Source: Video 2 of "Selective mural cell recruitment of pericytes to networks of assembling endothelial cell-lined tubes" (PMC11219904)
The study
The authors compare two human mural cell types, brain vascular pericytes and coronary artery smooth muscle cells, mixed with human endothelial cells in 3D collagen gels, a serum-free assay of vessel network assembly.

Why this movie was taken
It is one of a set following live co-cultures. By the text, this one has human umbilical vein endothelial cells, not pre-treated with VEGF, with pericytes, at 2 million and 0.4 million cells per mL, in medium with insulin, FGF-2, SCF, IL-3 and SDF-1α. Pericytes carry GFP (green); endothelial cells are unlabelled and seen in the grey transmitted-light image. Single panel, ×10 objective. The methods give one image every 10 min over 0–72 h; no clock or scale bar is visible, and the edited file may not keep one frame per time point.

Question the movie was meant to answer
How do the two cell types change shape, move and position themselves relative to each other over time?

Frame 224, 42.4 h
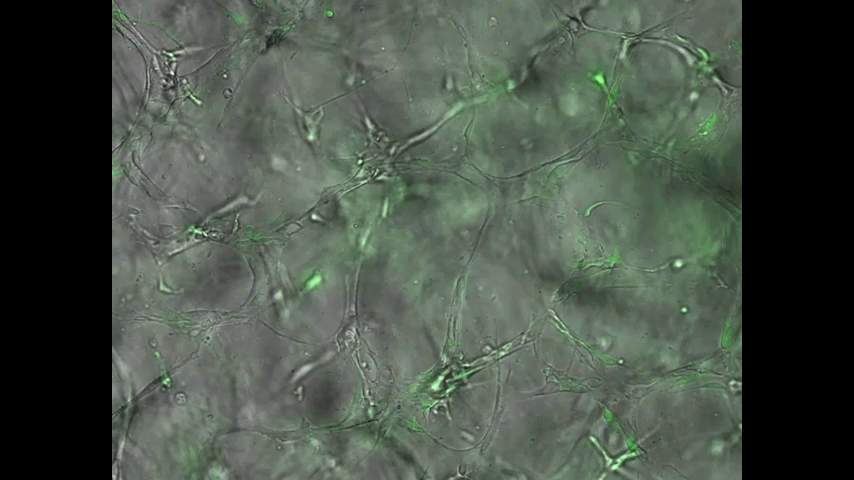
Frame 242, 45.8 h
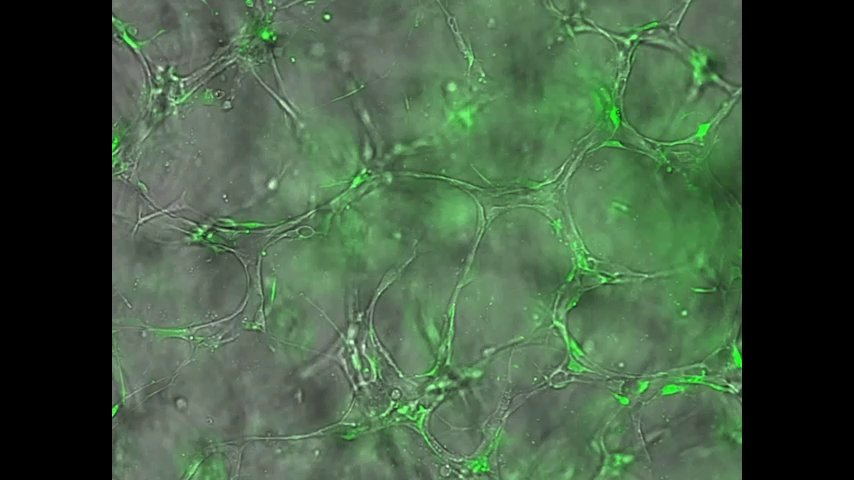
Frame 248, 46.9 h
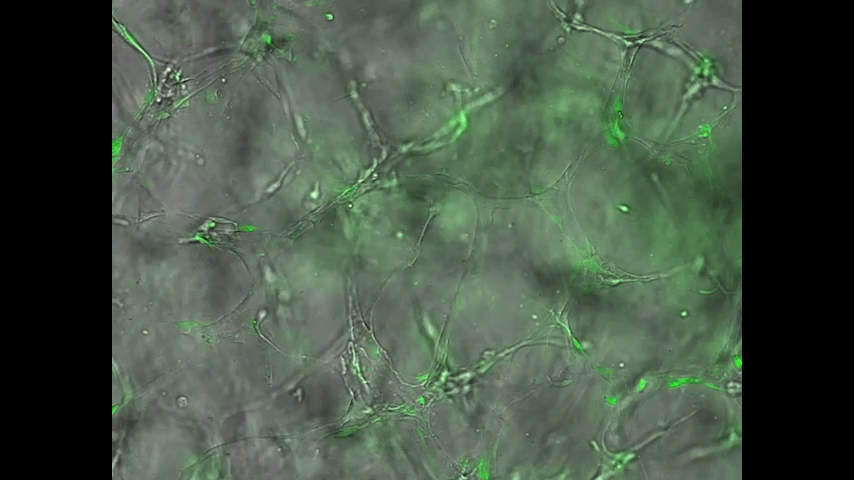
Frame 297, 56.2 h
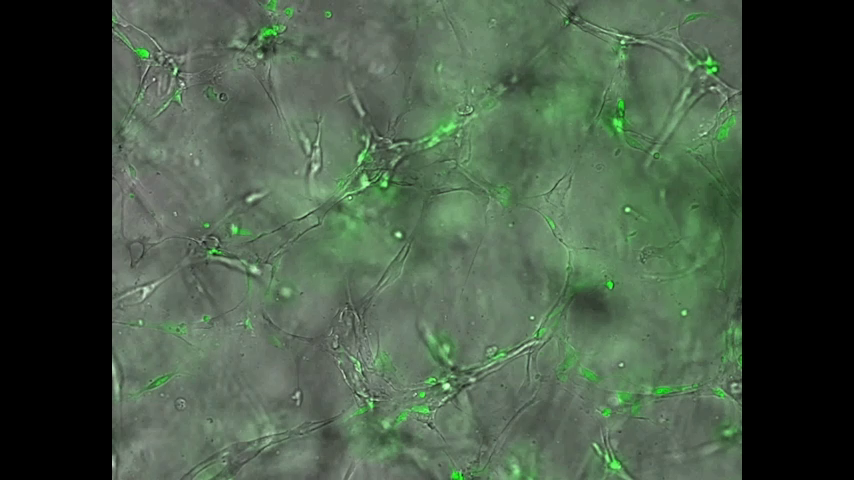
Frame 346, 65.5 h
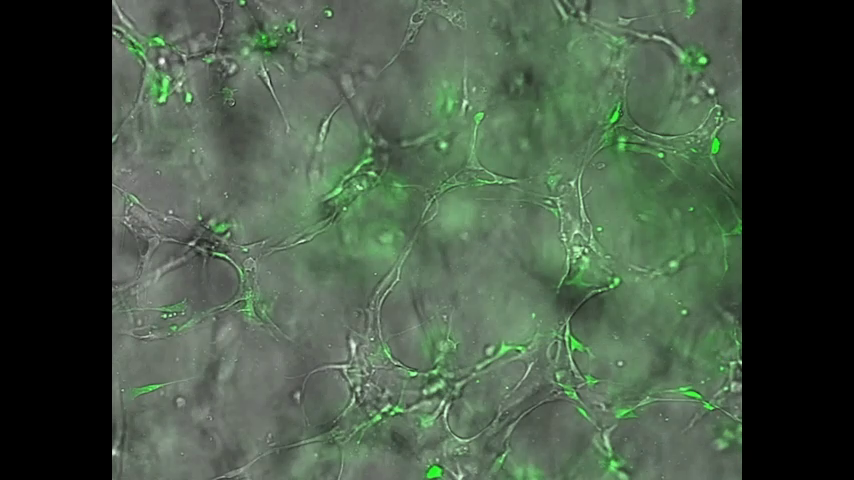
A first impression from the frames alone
Pericytes leave a strand hours before it thins and disappears. Seen: two GFP pericytes climb this strand toward the arch from about 48.4 to 51.1 h. The strand is still double-edged at 52.2 h, is a thread by 55.7-56.2 h even where the arch beside it is sharp, and is gone by 60.8 h. Known: pericytes help deposit basement membrane and support endothelial tubes. Inference: departure may remove support, or pericytes may sense an early change in the endothelium and leave first. The second reading would make pericyte exit an early sign of regression.

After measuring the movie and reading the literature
Support cells crossed a strand before it emptied
In one vessel strand two pericytes moved along and off before the endothelial part drew back the same way, but only 1 of 2 pericyte departures on that strand was followed by loss and 1 of 1 bare neighbouring strand lasted, so whether departure foretells loss remains untested.

The test that would settle the first reader's idea, whether pericyte exit goes with loss over many strands, could not be run on single-plane movies with jumping focus. What follows rests on four strands.

The observation is right. Two GFP pericytes climb the strand between lower cluster and arch, and it later becomes a thread and disappears. The lower half lost its pericytes by about 49-50 h and its edges at 52-53 h. The climb began earlier than stated, by about 46 h, and pericytes stayed on the upper strand until about 55.7 h, where edges faded within about an hour of their leaving. Focus is not the cause: the arch and left strand are sharp in frames where this strand is a thread. Hours are nominal because nearly one frame in four is a duplicate.

The strand did not thin evenly. Its double-edged part shortened from below, as if a cell drew back into the arch; width readings agree but are noisy. That this is endothelial retraction is inferred, with no endothelial label.

Counts speak against a simple rule. Of two pericyte departures on this strand, one was followed by loss. After the first, the upper half was GFP-free at 42-46 h and survived, though that departure was partial, pericytes returned, and edges dipped briefly. One bare neighbour of one followed survived about 19 h almost without GFP, and widened, though pericytes out of plane would be missed and green increases later. In Video6, one strand lost its link with its pericyte aboard, and another retracted opposite to its pericyte. For the first reader stands the 3-6 h order in the lower half. These few cases weaken prediction; they do not measure it, and cause is untested.

From about 65.5 h a new cell grew up close to the vanished path. Most comparisons differ by 2-3 pixels, against 7-9 for empty controls, but one differs by 6, and the faint thread is hardly stronger than background in this measure. Reuse of a matrix track is a suggestion.

The source paper shows recruitment and fixed endpoints only. The same laboratory has described pericytes travelling up and down tubes and sometimes changing tube, and tubes remodelling within guidance tunnels. Regression by endothelial migration is established in vivo, with pericytes left behind. What remains new is one strand's timing. Ordinary pericyte traffic followed by endothelial retraction is the best reading, at about 65%.

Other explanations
1) Pericyte exit removes support (about 12%). For: 3-6 h order in the lower half. Against: first departure survived (1 of 1, partial), bare neighbour survived (1 of 1), lag falls to 0-1 h at the top, a Video6 strand lost its link while covered (1 of 1). Test needed: ablation; cannot be run. 2) Pericytes sense early change and leave first (about 8%). For: same order; width was uneven before exit (noisy). Against: same traffic at 38-43 h without loss. Test needed: exit versus loss over many strands in z-stacks. 3) Joint migration with pericytes ahead (about 12%). For: same direction, shortening lag. Against: Video6 right strand, endothelium up and pericyte down. Test needed: labelled endothelium. 4) Focus or drift (about 3%). Against: sharp neighbours, images over many hours.

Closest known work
Nearest opened: PMC9441561, the same laboratory's review of the same assay: pericytes seen migrating up and down tubes within matrix tunnels, occasionally leaving one tube for another; tubes migrate and remodel once tunnels exist. What is left as new: only the timing of exit, thinning and loss on one strand. PMC4401640 (opened): developmental regression by endothelial migration and retraction, leaving basement membrane and pericytes behind; same retraction, but flow-driven, in vivo, and pericytes stay. PMC3877341 (opened): pericyte motility along tubes and tunnels in fibrin; no strand loss in the passages read. Not opened, search openings only: PMC6863948 (favours new sprouting over reuse of abandoned vessels), PMC4401649, PMC3795766 (zebrafish pruning by cell rearrangement).

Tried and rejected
Whole-movie count of covered versus bare strands: not done, survival unreliable with focus jumps. Path reuse as a finding: dropped to suggestive, since path strength on the thread equals empty frames and one comparison is 6 px. Automated width: used only for the direction of thinning. Green at y about 236 on the left strand is a bead; some late green there is out of focus, some may be arriving cells. An upper-right strand that fades and returns: focus not excluded. Video1: no clean strand.

